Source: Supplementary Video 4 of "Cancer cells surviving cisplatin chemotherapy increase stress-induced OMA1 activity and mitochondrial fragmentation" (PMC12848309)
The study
The authors treat PC3 human prostate cancer cells with cisplatin (6 µM, 72 h), remove the drug, and culture the survivors for 10 days in fresh medium. Earlier work described such survivors as enlarged and non-dividing. They compare mitochondrial shape, dynamics and stress responses in these survivors and in untreated PC3 cells.

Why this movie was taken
It is one of four movies from the time-lapse comparison of mitochondrial dynamics in the two groups. The caption does not say which group is shown; the scale and the file order suggest a cisplatin survivor 10 days after drug removal, but this is not certain. Mitochondria are stained with MitoTracker Green (shown in grey), a live dye. Single panel, single 2D plane, Airyscan confocal, 63x oil objective, 37 °C. No other structure is labelled. One frame every 30 s; the printed clock (min:s) runs from 00:00 to 14:30. Scale bar 10 µm.

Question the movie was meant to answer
How often do individual mitochondria divide or join over about 15 min, and does this differ between untreated cells and cisplatin survivors?

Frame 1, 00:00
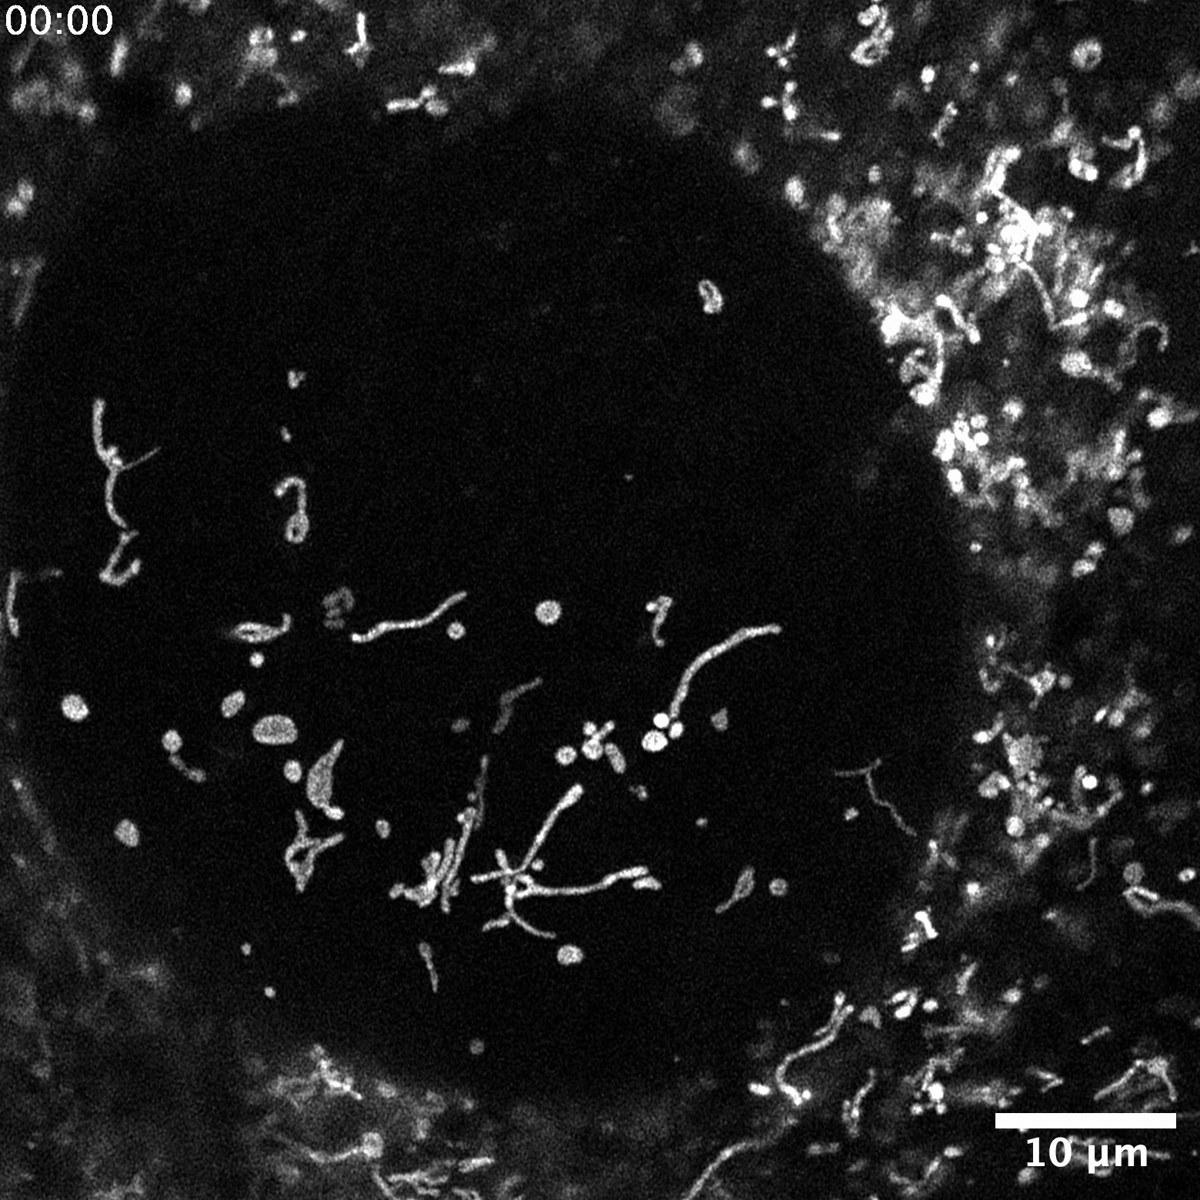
These mitochondria belong to what is probably a giant, non-dividing PC3 survivor of cisplatin. They are packed around an unstained, rounded region about 50 µm across, most likely its nucleus; a vacuole is less likely, and without a DNA label I can't exclude it. A nucleus this size would fit cells that keep copying DNA without dividing. The sparse, sharp mitochondria crossing it probably lie in a thin cytoplasmic layer above or below the nucleus, while the thicker cytoplasm beside it holds a dense, overlapping population.

In mammalian cells generally, Drp1 constricts and cuts mitochondria, often at ER contacts, while mitofusins and OPA1 join their outer and inner membranes. Microtubule motors bring partners together. The balance sets mitochondrial shape and lets contents mix, and the movie asks how often these events occur here.

At the start the population is mixed: unbranched tubules 6–8 µm long, a branched cluster, loops, and many separate spheres or swollen ovals of 1–2 µm. The cell therefore has neither one continuous network nor a fully fragmented one. Spheres could come from fission or from swelling, and a single frame gives no rates. The isolated mitochondria over the nucleus offer the clearest test; MitoTracker Green mainly reports where mitochondria are, so brightness shouldn't be read as membrane potential.

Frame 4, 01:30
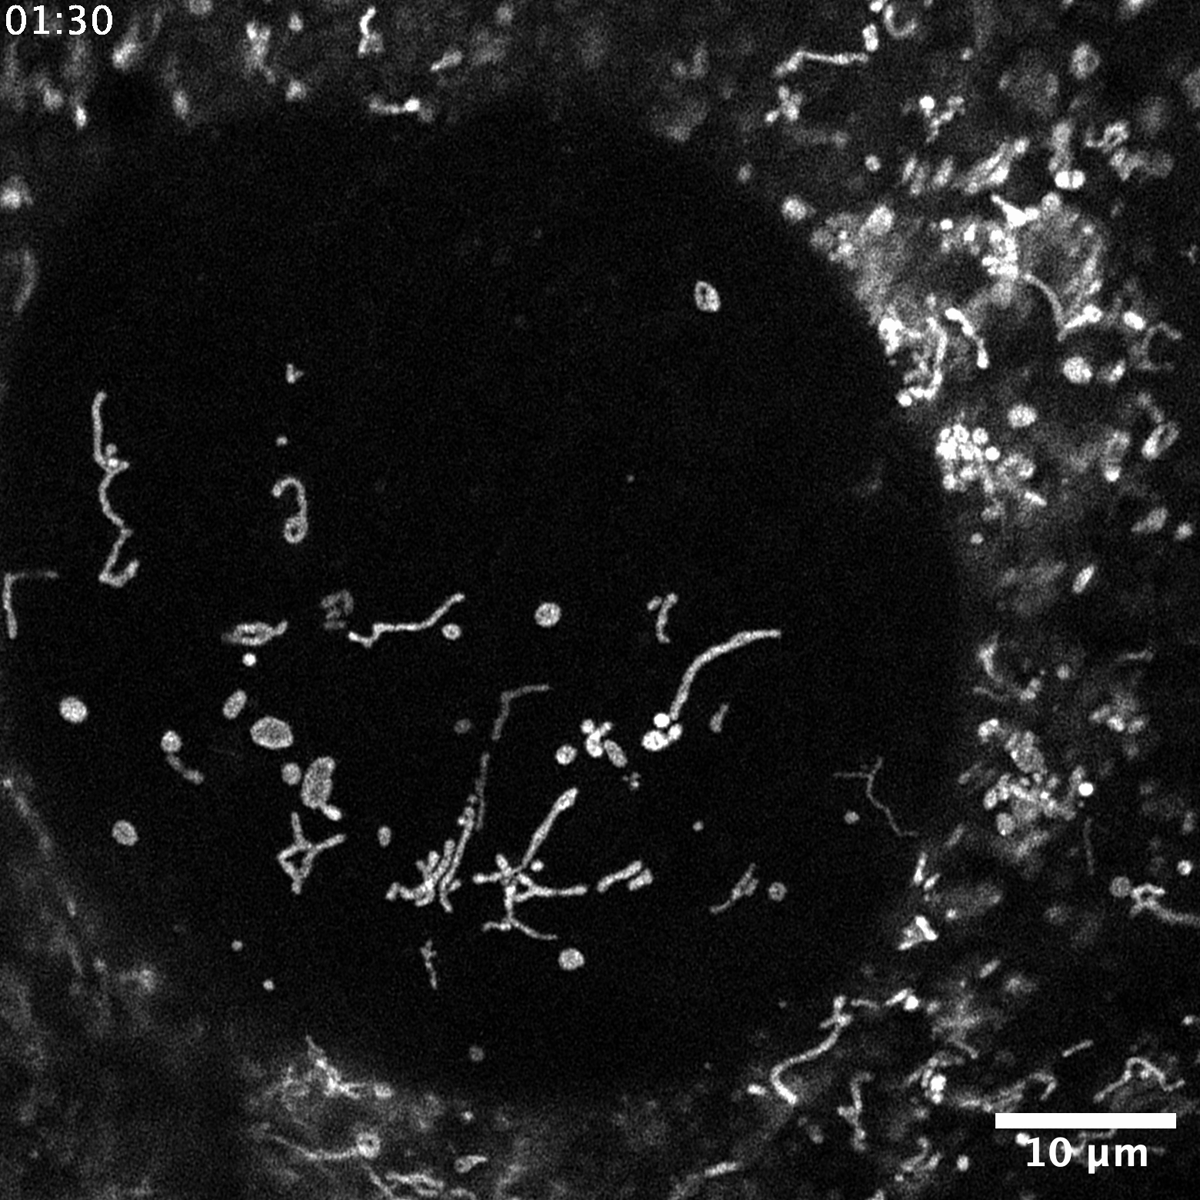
The cell appears to have divided one mitochondrion. Between 00:30 and 01:00, the long side arm of the branched cluster over the presumed nucleus parted, freeing a piece about 3 µm long that still lies in line with its stump at 01:30. The gap lasts and both ends stay in focus, which favours fission, probably by Drp1. A segment dipping out of the plane, or two tubules that only touched, remains possible.

Other mitochondria reshape without clearly dividing. A swollen, teardrop-shaped one draws in its tail and rounds up, while a thin side branch on another tubule disappears, by retraction or by leaving the plane. Two faint tubules now nearly meet end to end, but I can't call that fusion.

Most spheres and long tubules here barely move or change, so over 90 s they are stable forms rather than fleeting intermediates. Mitochondria in the thicker cytoplasm rearrange much more, but there, overlap and focal movement make joining or division unreadable.

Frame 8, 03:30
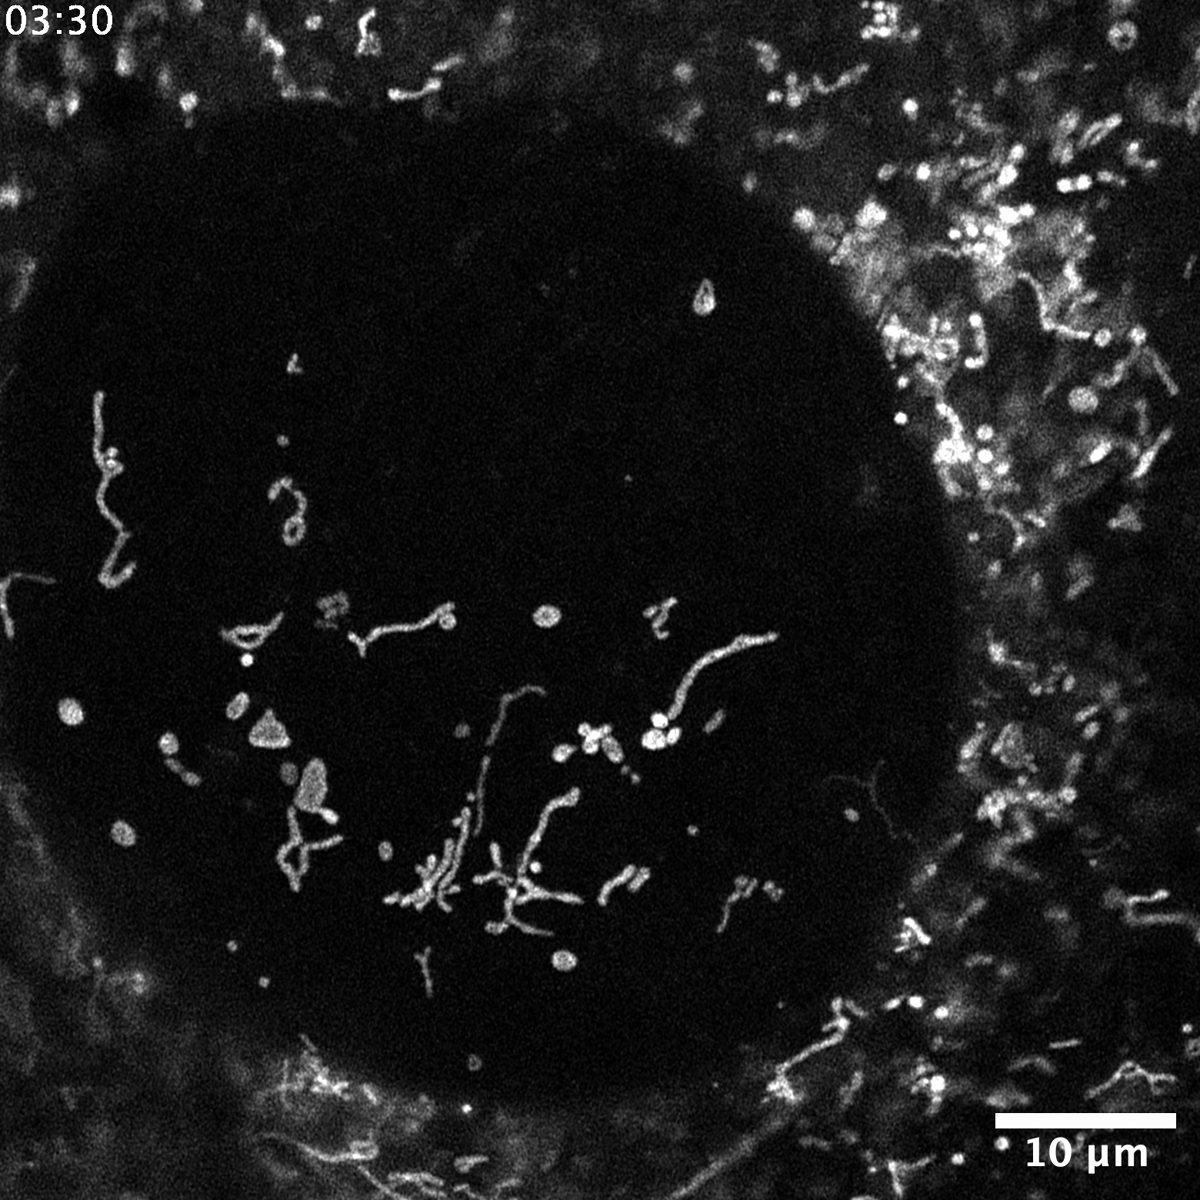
The cell probably divided a second mitochondrion, this time at the rim of the presumed nucleus. A short tubule there ended in a bulb; between 02:30 and 03:00 the two parted, leaving the bulb as a separate sphere under 1 µm across while the tubule shifted toward a nearby cluster of spheres. Pinching off an end like this would be one way to make spheres without swelling, though a sphere that merely touched the tubule would look the same.

The piece freed earlier from the branched cluster has bent and turned but stayed apart, which strengthens the case for fission.

Possible joining is less clear. One tubule's tip drew back onto the small ring-like sphere beside it, and with one dye, contact cannot be told from shared membranes or contents. The two faint tubules come within about 0.5 µm of each other but never meet.

Swollen mitochondria also change outline, one from oval to triangular, without dividing, so they remain deformable. A small sphere next to another swollen mitochondrion loses nearly half its signal while its neighbours keep theirs, which bleaching cannot explain; it may be losing dye or leaving the plane. Most others over the nucleus keep their form.

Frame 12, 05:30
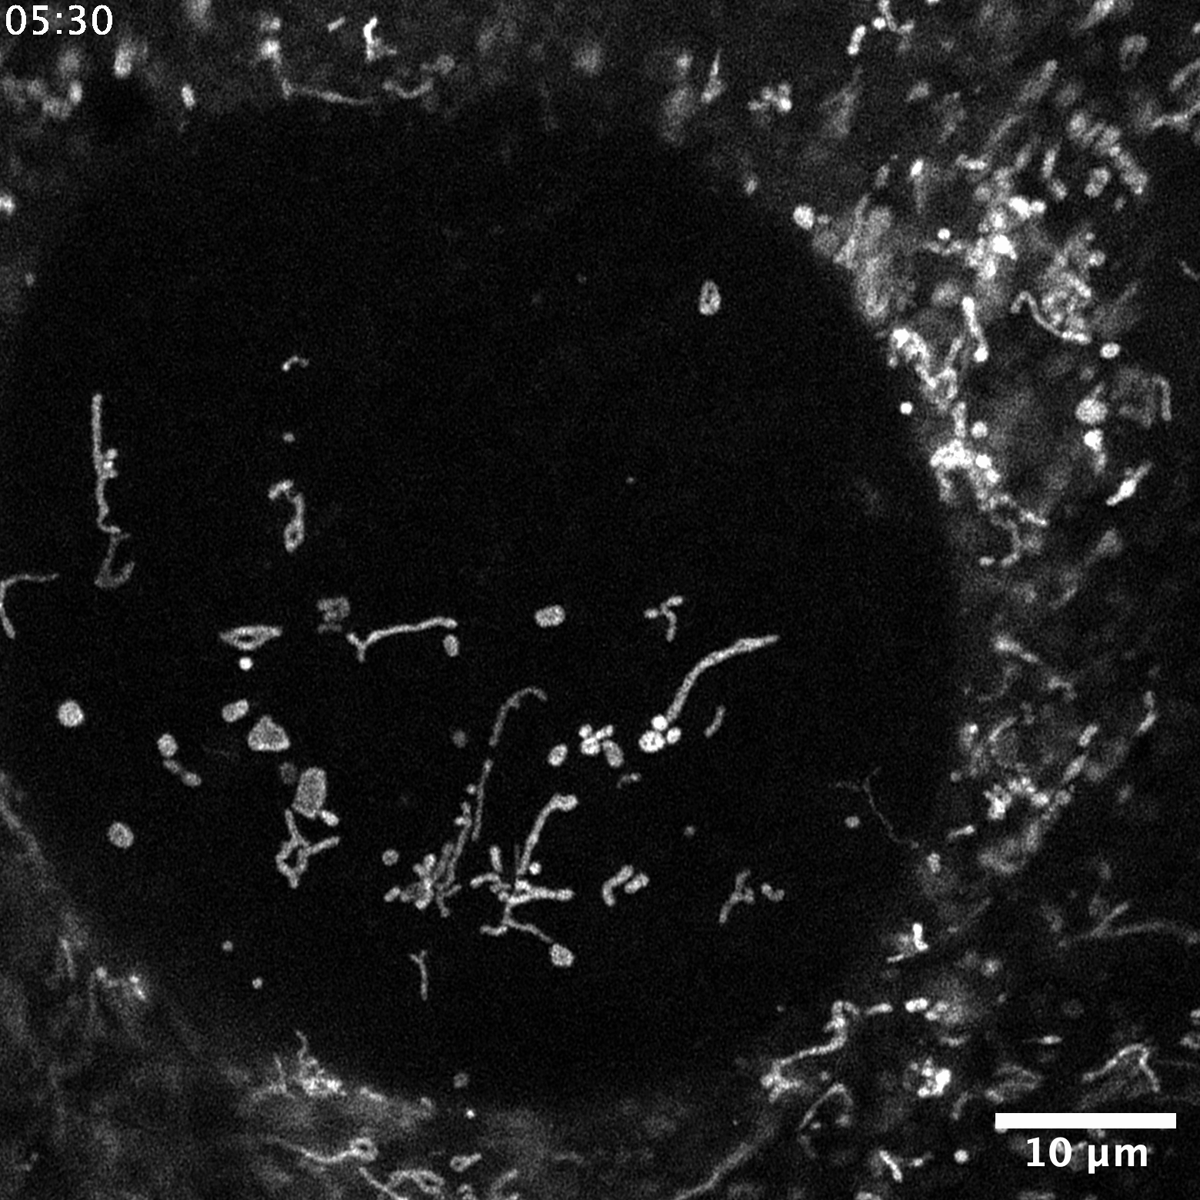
One segment of a long mitochondrion loses its dye as a unit. The hooked end of the longest tubule starts to dim after 03:30 and is down to about half by 05:30, while the rest of that tubule loses less than a tenth. The boundary between them is sharp and the hook keeps its outline, broadening at its bend, so neither bleaching nor a simple tilt explains it. The hook probably already has its own matrix, cut off from the tubule it seems to continue. MitoTracker Green was retained by depolarized hepatocyte mitochondria, which swelled slightly [PMC9460511], so depolarization alone may not suffice; membrane damage and swelling, perhaps light-induced, are guesses.

The cell also makes and breaks contacts. The ring-like sphere that a tubule's tip drew onto parts from it between 04:00 and 04:30; as it was separate at the start, this is a touch or a brief "kiss-and-run", not fission of a bulb. A small L-shaped mitochondrion over the nucleus parts from its foot between 04:30 and 05:00, a fission candidate weakened when the two almost touch again by 05:30.

The branched cluster's lower arm extends to a separate sphere and meets it by 05:30, probably drawn along microtubules. The two faint tubules stay about 0.6 µm apart.

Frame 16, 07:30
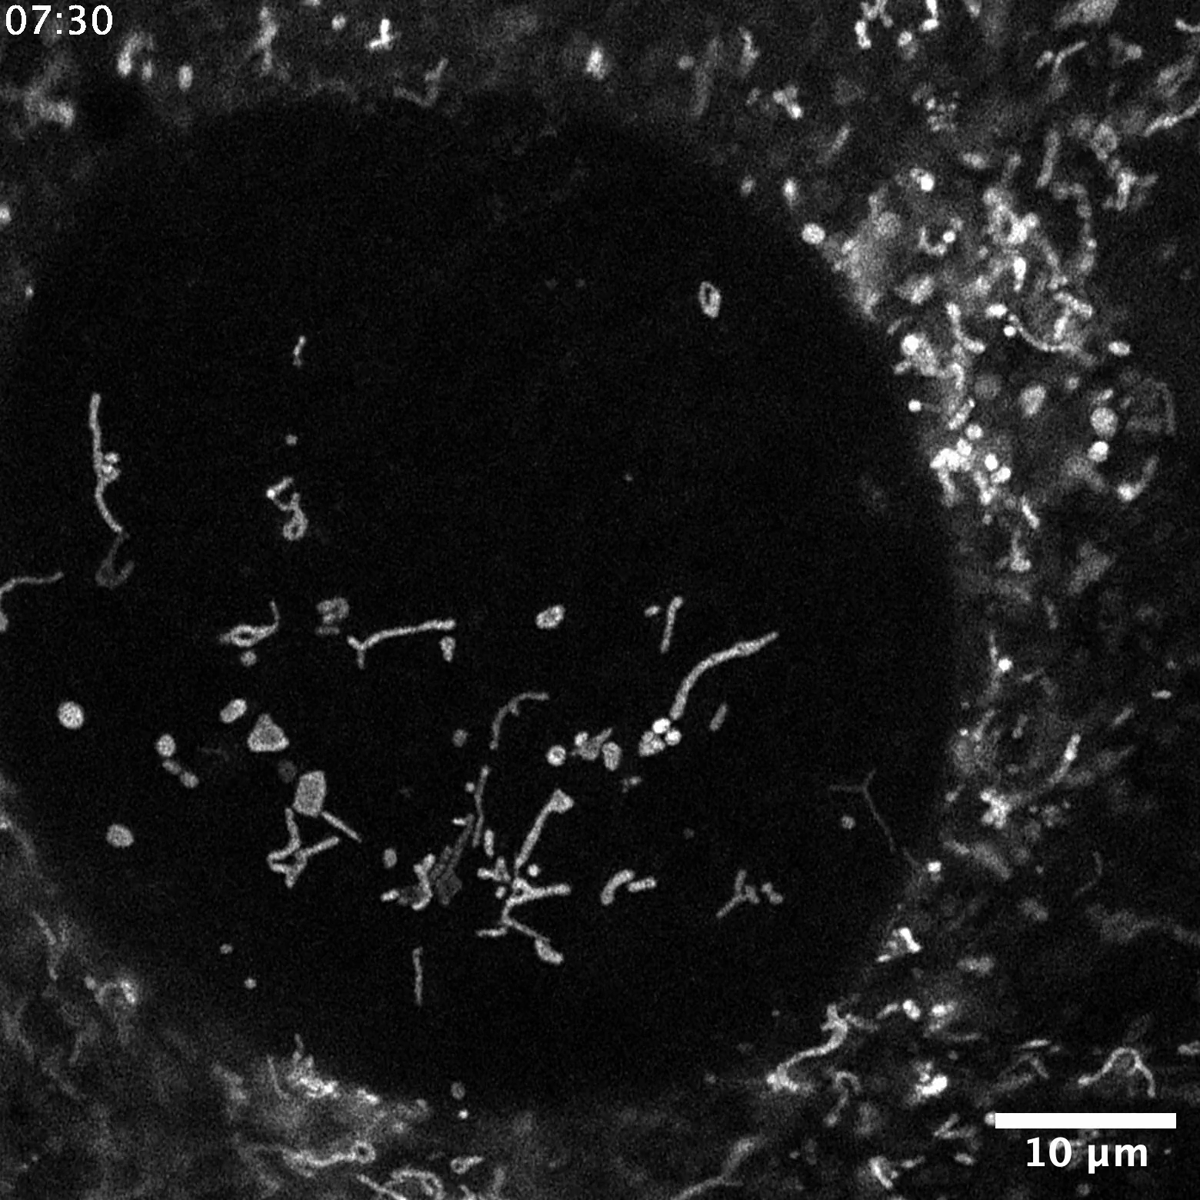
The cell takes its branched cluster apart further. The short arm and the arm beside it had hung from the junction by a dim link; by 07:30 that link is gone, leaving both arms and a small bead apart from the rest. Drp1 could make such cuts, but arms that only overlapped the cluster and slid away would look similar. On the other side, the lower arm and the sphere it met have stayed together for two minutes, with the sphere drawn out like a club; this supports joining, though only shared contents would prove it.

The hooked segment has faded to about a third of its starting signal relative to its neighbours, while the tubule above it stays bright, so loss of dye remains confined to one unit. Part of the tubule bundle next to the cluster now fades too and spreads into a pale sheet, so swelling or flattening goes with the loss.

Beside a swollen mitochondrion, a small bulb gives way between 07:00 and 07:30 to a straight tubule about 2–3 µm long. Kinesin can pull such tubules out along microtubules in other cells, but a tubule tilting into the plane would look the same. Elsewhere a small branched mitochondrion straightens into a rod, leaving a dot beside it, a fission candidate or a lost contact.

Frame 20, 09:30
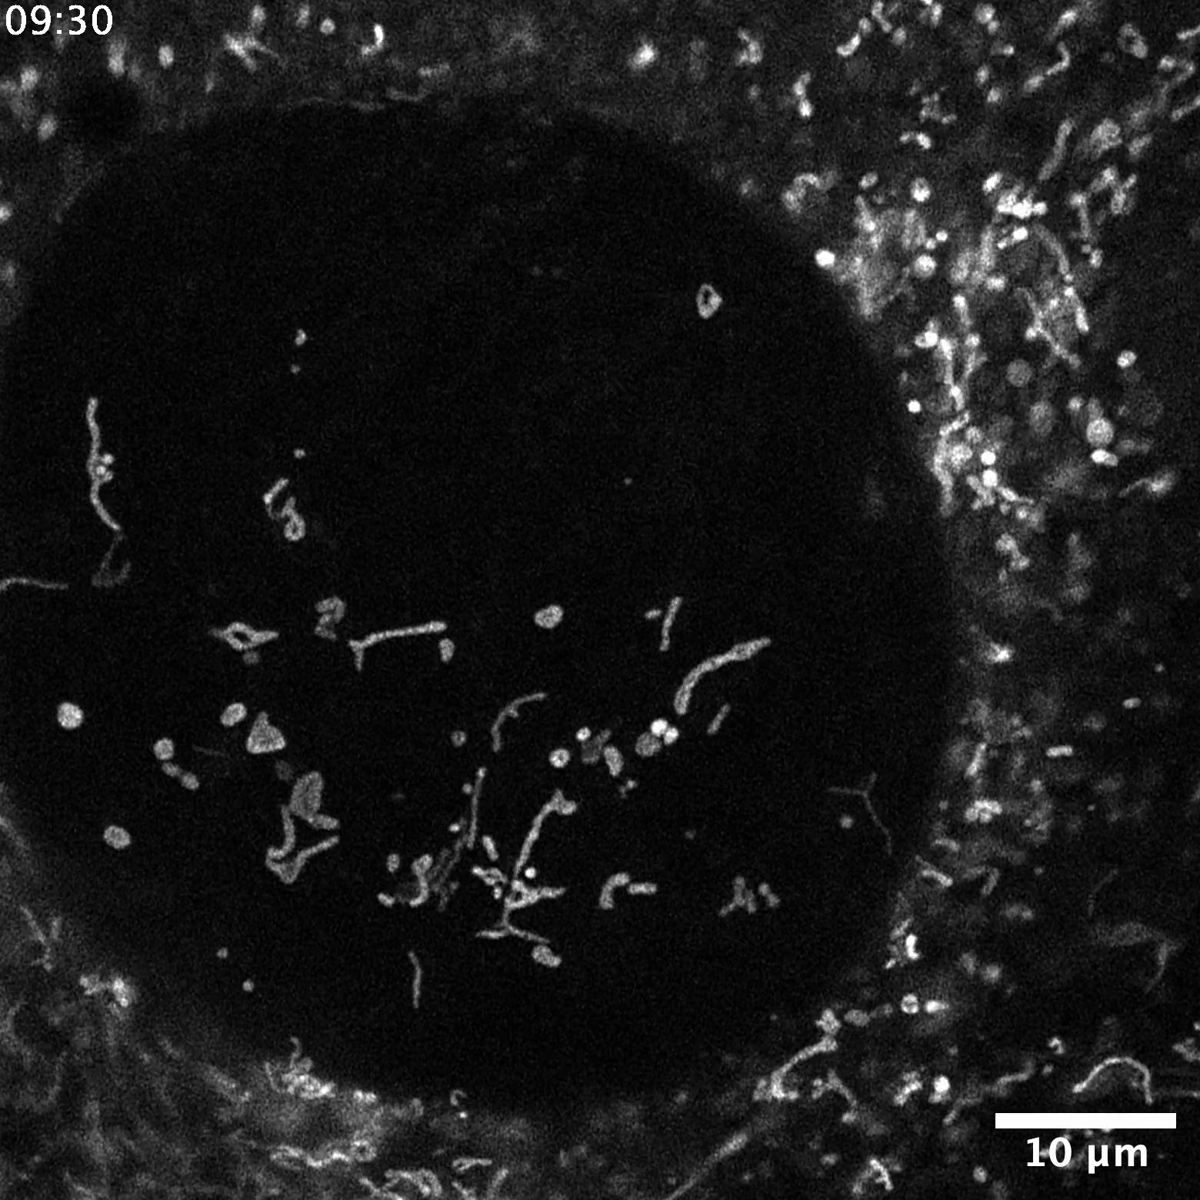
Two touching mitochondria over the presumed nucleus begin to lose their dye together. The upper arm of the looped mitochondrion reaches the swollen one between 07:30 and 08:30. The swollen body then dims to about three quarters of its signal relative to its neighbours by 09:00, and the loop has also begun to fade and widen by 09:30. Fusion that let one failing mitochondrion drag the other along would explain this, but two neighbours failing separately, or light damage to both, would too. In the cluster of spheres farther along the nucleus, one pale, enlarging body fades while the spheres touching it stay bright, so contact alone does not spread the loss.

The straight tubule beside the swollen mitochondrion proves short-lived: it is largely gone by 08:00–08:30, leaving a blunt stub. Retraction once microtubule pulling stops would explain this, as would tilting out of plane.

On the branched cluster, the club-like tip is an oval again beneath the arm's end, still close enough to touch. Over the upper nucleus, the rod and the dot that had parted and met before separate once more between 07:30 and 08:00 and are nearly 2 µm apart by 09:30.

Mitochondria in the thick cytoplasm still rearrange every 30 s, so motility outpaces clear division or joining.

